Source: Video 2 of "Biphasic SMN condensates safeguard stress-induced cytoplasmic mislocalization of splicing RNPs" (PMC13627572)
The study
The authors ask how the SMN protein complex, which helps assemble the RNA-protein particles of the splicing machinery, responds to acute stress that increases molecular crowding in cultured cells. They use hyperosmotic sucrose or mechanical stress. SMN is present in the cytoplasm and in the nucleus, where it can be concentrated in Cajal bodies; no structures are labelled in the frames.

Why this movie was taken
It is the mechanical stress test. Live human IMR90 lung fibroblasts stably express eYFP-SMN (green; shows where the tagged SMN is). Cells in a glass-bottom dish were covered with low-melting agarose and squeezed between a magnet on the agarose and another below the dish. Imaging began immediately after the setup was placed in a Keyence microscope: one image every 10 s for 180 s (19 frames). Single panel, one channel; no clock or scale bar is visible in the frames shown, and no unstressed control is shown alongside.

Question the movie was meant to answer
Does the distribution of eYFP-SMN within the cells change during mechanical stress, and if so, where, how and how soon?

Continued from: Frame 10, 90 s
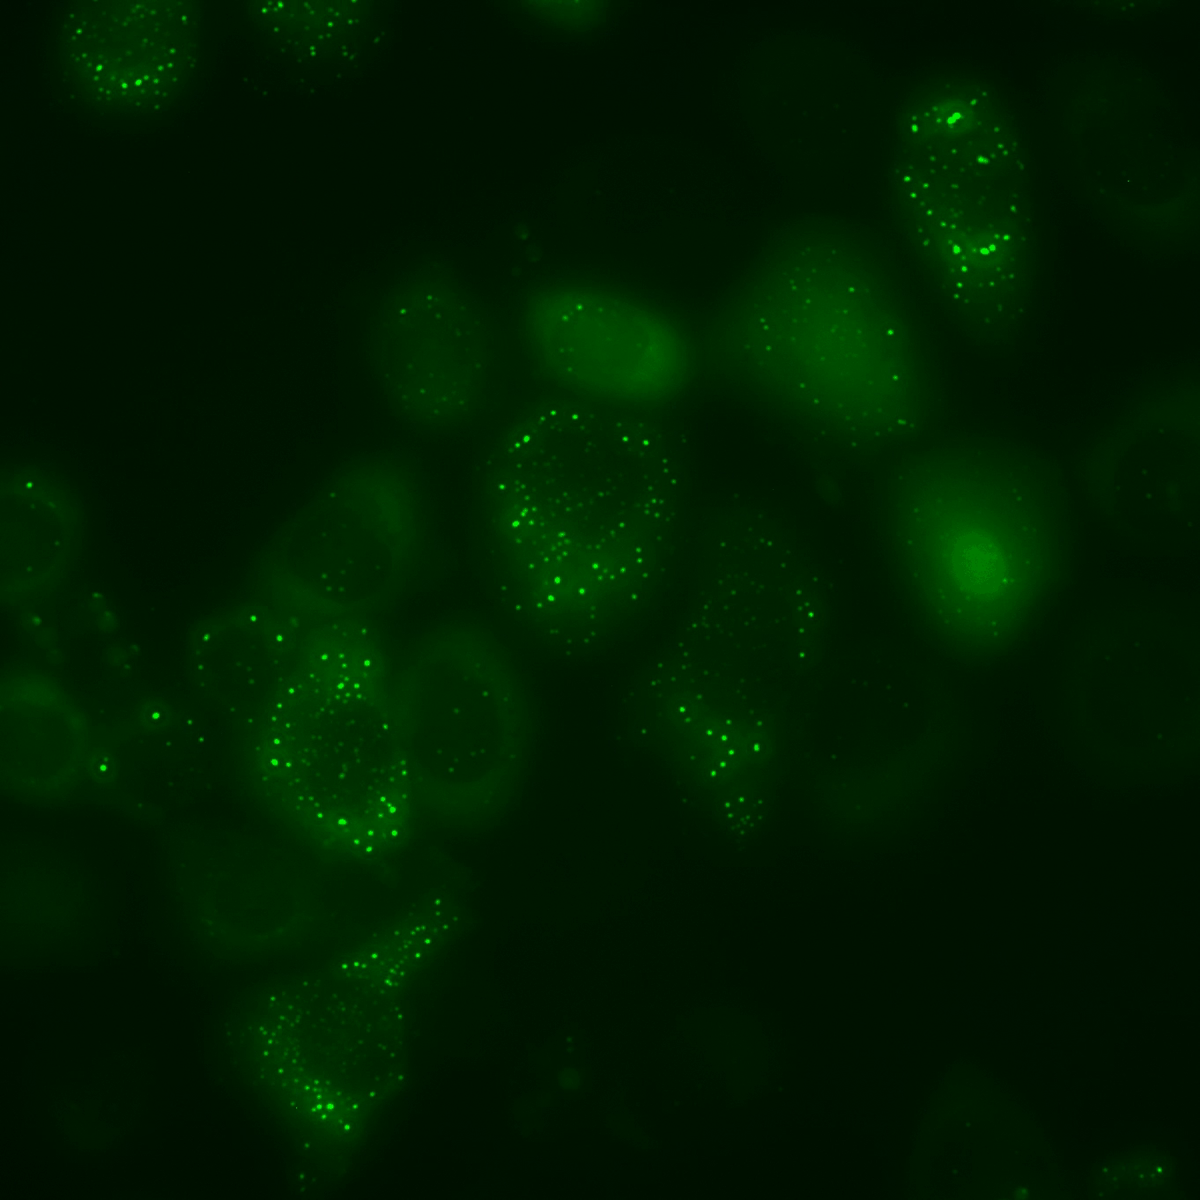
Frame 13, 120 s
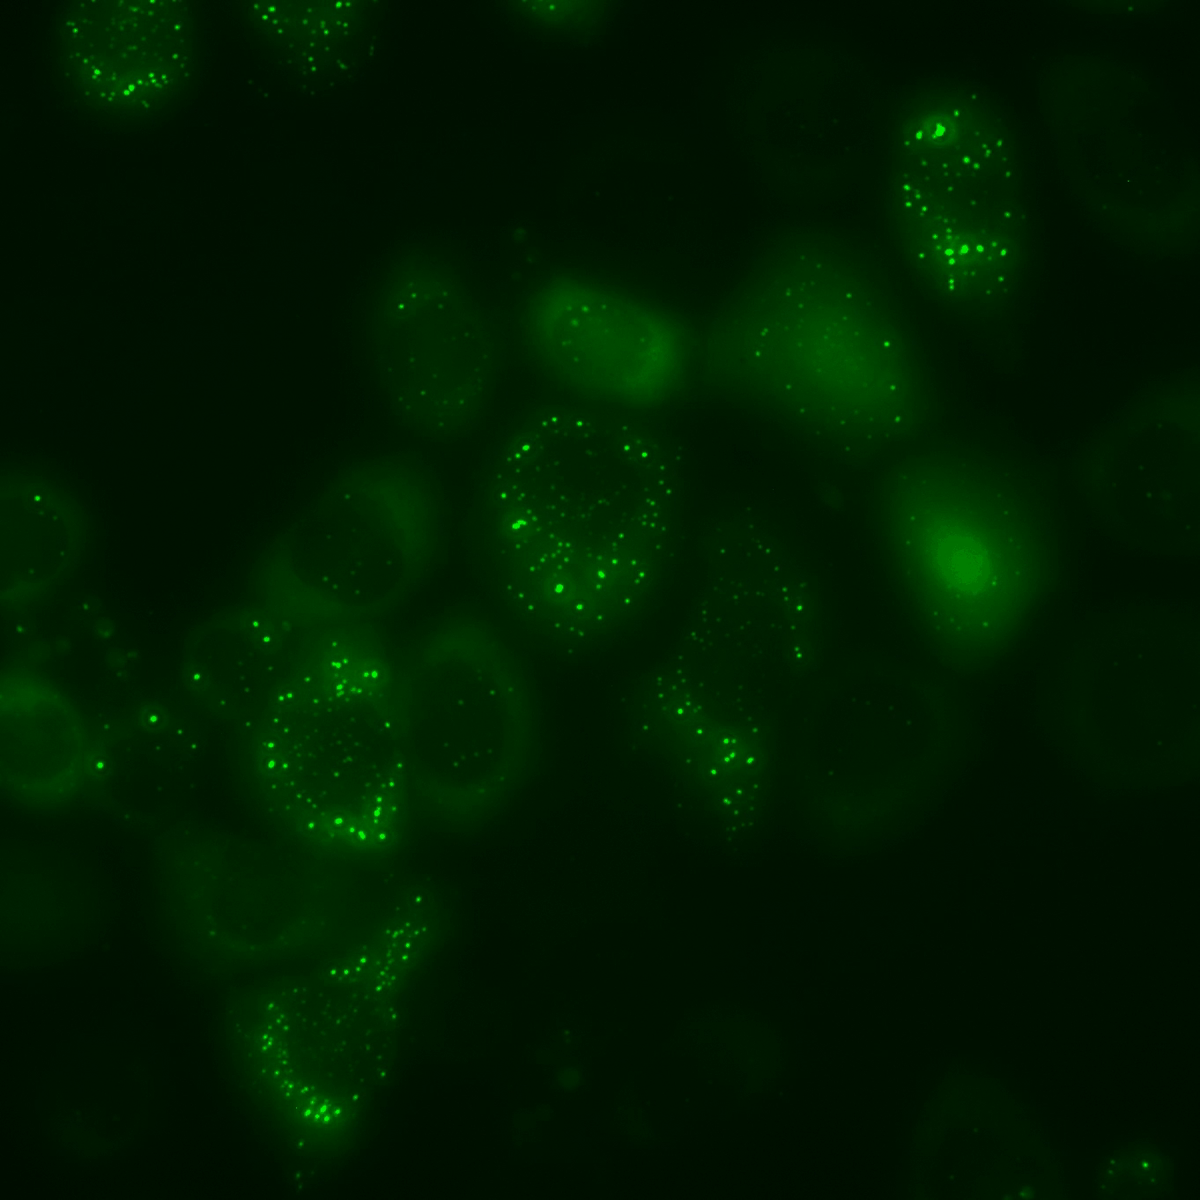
SMN has entered a slower, consolidating phase: existing cytoplasmic granules become larger and more grouped, and the number of puncta begins to fall, with no obvious wave of new ones. In the central cell and the bright cell above the lowest one, eYFP-SMN granules now ring a clearer nuclear area, while many fine dots over it have faded; some of these may simply have left focus. The light held in granules levels off in these two cells, so new recruitment has slowed there.

The central cell's large lower granule arises by merging. Two neighbours at 90 s become one two-lobed spot at 100 s, rounder by 110 s and nearly as bright as both together, so its growth is not just a focus effect despite its halo. Fusion followed by rounding is what liquid-like condensates would do.

Cell retraction also brings granules together. The isolated cell shortens and packs granules near both ends of its nucleus, while the lowest cell draws in its upper arm and granules crowd at its opposite end. Continued shrinkage could add crowding, but shrinkage alone would also shorten the distances between granules.

The thick neighbours stay largely diffuse, and the most domed cell keeps its narrow bright core with a few peripheral puncta. Dark nuclei still show no clear SMN gain.

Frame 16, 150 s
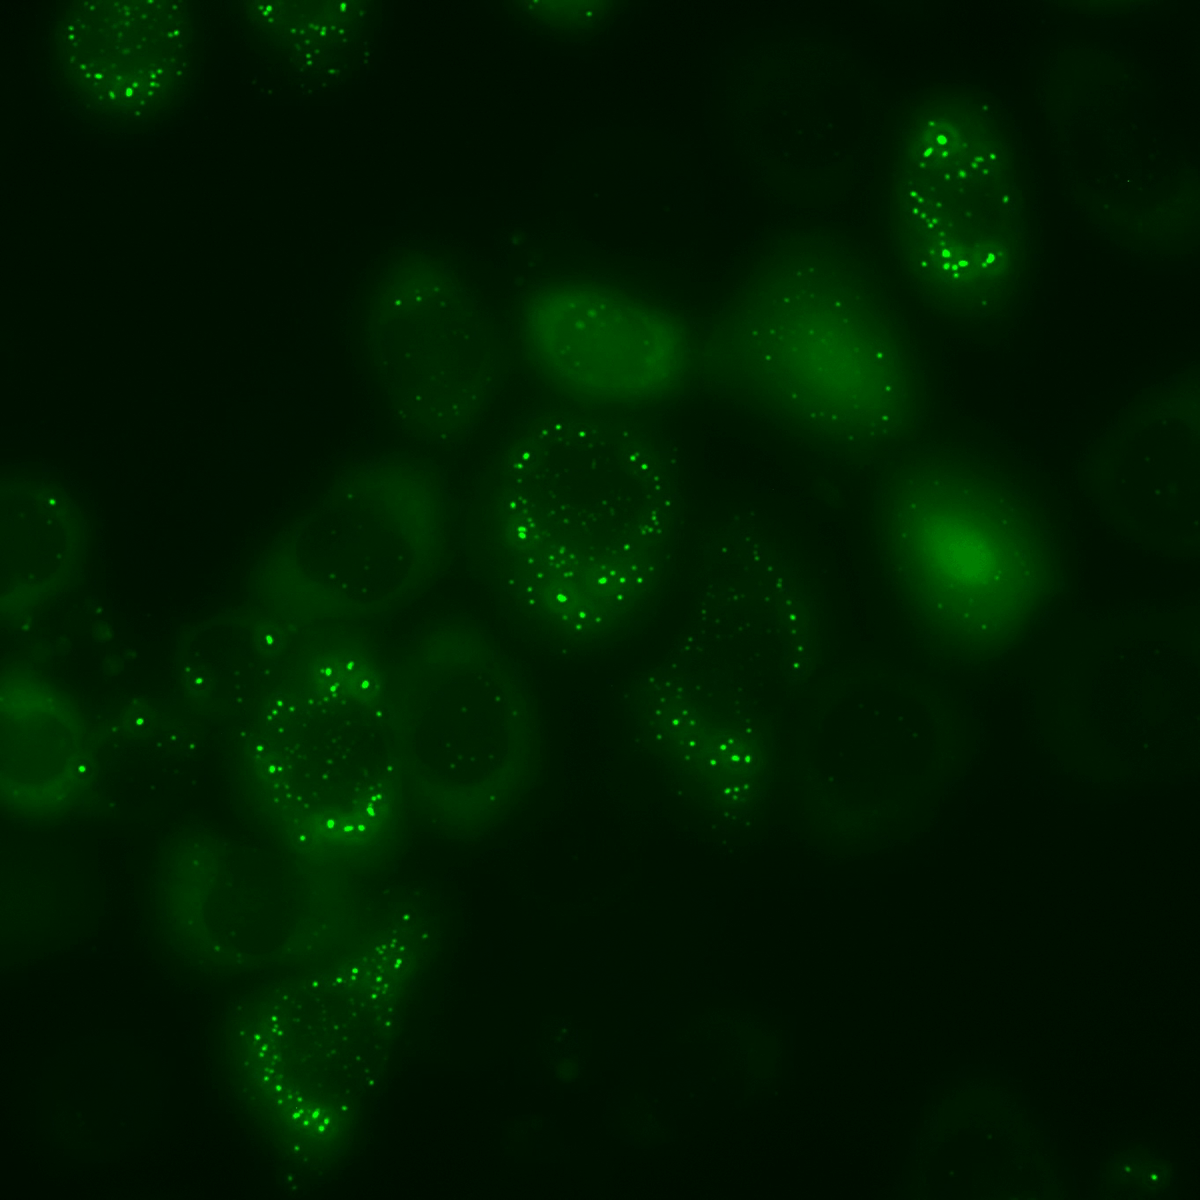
SMN granules continue to coalesce, and each further merger strengthens fusion as a cause of the coarsening. In the dim cell beside the upper end of the bright cell, two neighbouring eYFP-SMN granules approach, touch at 130 s, and become one elongated spot that stays single to 150 s with about the summed brightness of both. Granules overlapping at different heights could look similar, but would have to stay aligned. In the isolated cell, an irregular cluster at one end of the nucleus becomes a compact, rounder granule, as expected if condensates are liquid-like and surface tension rounds them.

The bright cell likewise ends with fewer, larger granules around its nucleus, while the light held in its granules hardly changes, so material already condensed is being pooled. Not every contact leads to merging: in the central cell, a bright elongated spot resolves into separate dots.

The lowest cell's upper arm keeps shortening, but its many small granules persist. The thick cells remain largely diffuse, and nuclei that can be seen clearly show no SMN gain.

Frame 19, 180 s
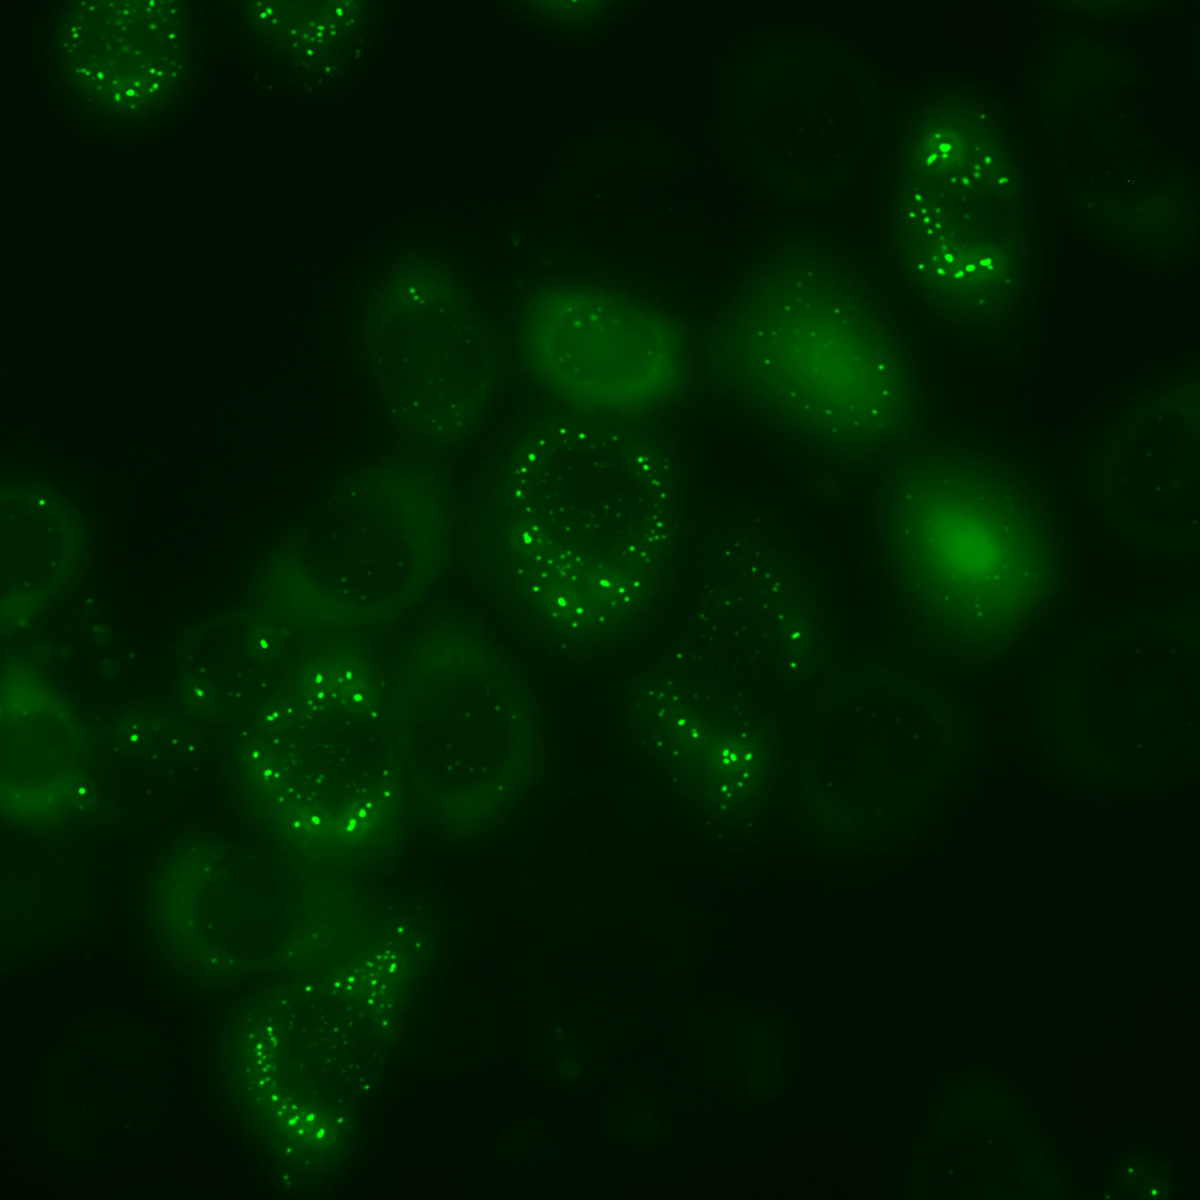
SMN granules keep merging in the responding cells, with no obvious wave of new ones. Along the edge of the tapering neighbour, two small eYFP-SMN granules meet at about 160 s and become one brighter, elongated spot, which appears to take in a third by 170 s. A touching pair beside the central cell's nucleus still has two lobes at 170 s and becomes a single elongated spot only at 180 s. Such slow joining is expected of viscous condensates that fuse and then round up, though tight clustering below the resolution limit would look the same. In the isolated cell, granules crowd into elongated groups at both ends of the nucleus.

The thick cells keep most SMN dispersed, so the response stays uneven. In the cell above the central one, the nucleus is faintly outlined again without SMN enrichment, supporting overlying cytoplasm rather than import as the source of its earlier glow.

SMN's redistribution is therefore chiefly cytoplasmic: more puncta from 10 s, rising most steeply by 30 s, then brightening to about 90 s and a coarsening in which puncta become fewer by about a fifth while the largest ones multiply. Without an unstressed control, crowding remains a likely cause, not a demonstrated one.

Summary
SMN works with its Gemin partners to load Sm proteins onto small nuclear RNAs in the cytoplasm; the particles then enter the nucleus. Its cytoplasmic pool can be dispersed or condensed into granules. At 0 s, already after compression, most eYFP-SMN is dispersed, though many cells hold fine puncta and the isolated cell carries larger granules. By 10–20 s the cells have flattened and sheared, and more puncta appear. The steepest rise comes by 30 s, as several cells draw in: distinct puncta are then over three times as many as at 0 s. To about 90 s the granules brighten while total light in the bright cell's area barely changes, as expected if dispersed SMN is condensing. Mergers are visible from about 60 s. From 90 to 180 s, puncta fall by about a fifth while the granules become larger and more grouped around nuclei. Several touching pairs become single spots with about their summed brightness, probably by fusion. Thick cells stay mostly diffuse. Crowding from water loss or deformation is a plausible driver: other multimeric proteins condense within seconds of osmotic compression (PMC7948973). Cell volume was not measured here, and changing height and focus exaggerate some of the gain and cause most of the early cytoplasmic dimming.

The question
Yes: in many cells eYFP-SMN shifts from a mainly dispersed to a more granular distribution, chiefly in the cytoplasm and often around the nucleus. The increase is visible by 10–20 s, clear by 30 s, and followed by brightening to about 90 s and coarsening through 180 s. Clearly outlined nuclei show no obvious gain of SMN, and their fine dots cannot be assigned to Cajal bodies. The movie answers the question partly. The redistribution and its order are well shown, best in the bright cell at 0, 30, 60 and 180 s. Its cause is not, because there is no pre-stress frame or unstressed control, and widefield focus drifts. An onset before imaging cannot be excluded. The study's osmotic-stress movie offers indirect support: IMR90 cells go from diffuse cytoplasmic SMN to many small granules, then fewer larger ones, and become mostly diffuse again by the end of recovery.

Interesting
Neighbouring cells respond very differently. The bright cell becomes granular, while the equally conspicuous domed cell stays mostly diffuse and dim neighbours with smooth cytoplasm form few granules. Total SMN level may therefore not set the response; local strain, water loss or cell state might. I am fairly sure of the variation, although blur hides granules in thick cells. Confocal imaging with a volume marker and a crowding sensor would test this.

Granules that touch often become one spot holding about the light of both, and some round up within 10–20 s, yet others part again and clusters in the isolated cell stay elongated or lobed at 180 s. This could mean liquid-like but viscous condensates, or unfused granules in tight contact. Purified SMN forms droplets that can fuse (PMC9684302). Confidence is moderate. Fast high-resolution imaging and photobleaching of part of a granule could separate these.

Fine dots within some nuclear outlines stay small while cytoplasmic granules coarsen. Chromatin or different partners may limit nuclear merging. Confidence is low because overlying cytoplasm is not excluded; confocal sections with coilin and nuclear-envelope markers would help.

